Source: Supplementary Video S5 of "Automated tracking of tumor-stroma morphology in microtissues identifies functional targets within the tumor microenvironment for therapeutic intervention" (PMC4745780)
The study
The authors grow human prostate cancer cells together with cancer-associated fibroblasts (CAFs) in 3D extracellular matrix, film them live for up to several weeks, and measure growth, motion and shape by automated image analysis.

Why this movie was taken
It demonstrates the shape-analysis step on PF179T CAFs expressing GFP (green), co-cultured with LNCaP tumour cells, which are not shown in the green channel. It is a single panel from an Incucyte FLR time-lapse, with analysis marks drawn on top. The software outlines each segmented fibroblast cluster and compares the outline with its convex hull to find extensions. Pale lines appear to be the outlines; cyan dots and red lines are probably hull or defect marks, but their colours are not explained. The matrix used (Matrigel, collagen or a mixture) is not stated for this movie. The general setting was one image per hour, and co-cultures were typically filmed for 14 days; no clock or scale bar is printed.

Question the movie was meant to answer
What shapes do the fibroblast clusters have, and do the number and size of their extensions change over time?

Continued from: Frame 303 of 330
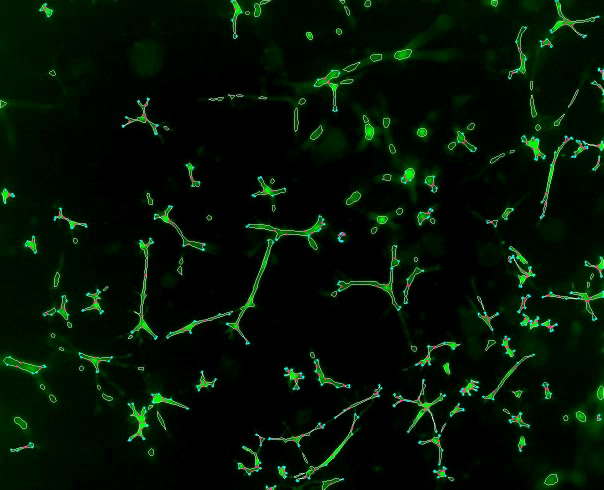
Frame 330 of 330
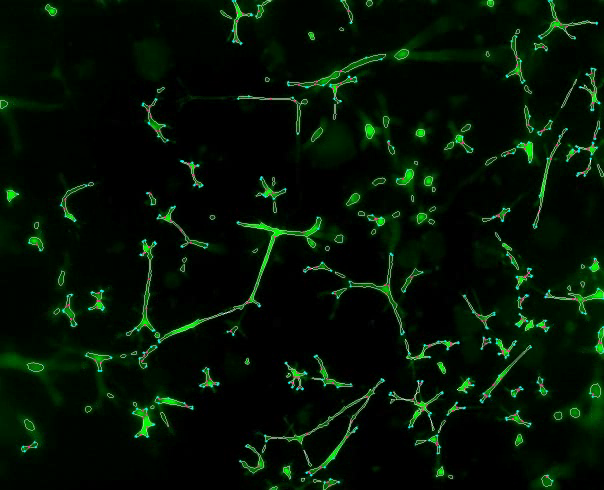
The fibroblasts end the movie still exchanging arms, while a few strengthen long axes that converge on neighbours. Right of centre, the former curved spindle is again three-armed: its lower arm fills stepwise along a faint strand already there and almost meets the neighbour below, whose left end bends toward it. Cytoplasm probably enters a process that adhesions now hold. Left of the midline, the descending strand's lower tail is drawn in by midway, and its node later shares an outline with the spindle at its side; traction may be shifting onto that axis, but contact remains unproven.

At far left, a small branched cell above the T-shaped cell replaces its rightward arm with a long upward curve over about a dozen frames. The curve first appears as a faint hook while the old arm is still present, then persists; the T-shaped cell itself keeps its place. The upper-left star loses arms and becomes a bent spindle, whereas the lower-left cell's late blurring is defocus.

Cells on both sides edge inward by another 1 to 2% without haze, supporting continued gel contraction. Extensions have become longer and more numerous than at the start, yet individual arms remain replaceable.

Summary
PF179T fibroblasts turn from mostly round, separate cells into long, branched ones, probably by anchoring actin-driven protrusions to matrix and pulling on them with actomyosin. If frames are hourly, the film spans nearly 14 days. Outlines are about 90% round at frame 1, 75% by frame 17, and 41% by frame 42 (about 41 h), when spindles and stars are widespread; by frame 79 only about a quarter are round. This is slow: ocular fibroblasts in collagen gel spread fully in about 6 h [PMC2764386]. Thereafter the layout is steadier, but cells exchange arms and a few bodies relocate (frames 110 to 143). From frames 202 to 330 selected axes become very long, and several approach or share outlines with neighbours. Spacing between cells shrinks by about 19% in length overall: 7% by frame 42, 10% by 79, almost none from 86 to 110, then slowly, and faster again after 286. In the companion film of the same field, LNCaP organoids, seen by phase contrast, grow and move inward too. Tissue features with little GFP converge as fast as the rest, so whole-gel contraction is better supported than fibroblasts each migrating inward. Protrusion and retraction on the spot can contract collagen in other fibroblasts [PMC2764386]. Extra haze appears around frames 18, 48, 116, 161, 212 and 286 and fades over tens of frames, probably from medium or plate handling, and may add to single contraction steps.

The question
The shapes run from round bodies to spindles, stars, L-shaped and curved cells, and joined chains. The number of extensions rises, then levels off. Marked tips go from about 17 at the start to 42 by frame 17, 160 by 42, 280 by 79 and 320 by 97; after that they stay near 250 to 350. Tips per outline rise from 0.3 to about 2 by frames 66 to 97 and then fall to about 1.4 to 1.8, so the later film brings replacement and, in a few cells, lengthening, not more arms per cell. Long outlines (90th percentile) double in length by frame 42 and change little afterwards, while the very longest keep growing to about frame 300. Exact counts are unreliable: single defocused frames (81, 85, 93, 102, 109, 171) cut tips sharply, faint processes escape outlines, arms fragment and touching cells merge. The number of outlines more than triples, partly through fragmentation and cells entering as the gel shrinks; division is not excluded.

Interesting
First, the fibroblasts activate out of step: some are spindles by frame 17, while others spread only by frame 79. This could reflect local stiffness, depth, tumour-cell proximity or CAF heterogeneity. I am fairly confident of the asynchrony, though defocus exaggerates it. Matrix matters too: in the study's Matrigel-only culture the CAFs stay compact or short-armed to the end, so the long arms here probably need collagen. Confocal tracking with labelled LNCaP cells, compared with CAFs alone, would test proximity.

Second, arms often thicken along faint strands already present, and bright bodies slide along such strands, as in the rounded object that resolves into two thin bodies near frame 75. Fibroblasts may keep thin anchored processes, or reuse aligned matrix, as a memory of direction. Confidence is moderate, since focus can mimic thickening. Membrane-labelled CAFs with fibre imaging, plus laser cutting of strands, would separate the two.

Third, long axes converge into chains: a faint strand left of the midline already points at the central spindle at frame 237, thickens until the outlines touch near frame 264, parts briefly, and is joined at 330; two long cells below centre meet at their tips. Traction could align matrix between cells and guide them together. Convergence is clear in these cases; true contact is uncertain. The study's untreated control forms similar long networks, whereas its culture with the FAK inhibitor PF-373228 keeps fewer, scattered long cells, in line with a role for adhesion signalling. Two-colour CAFs, cadherin staining and myosin inhibition would test contact and guidance.

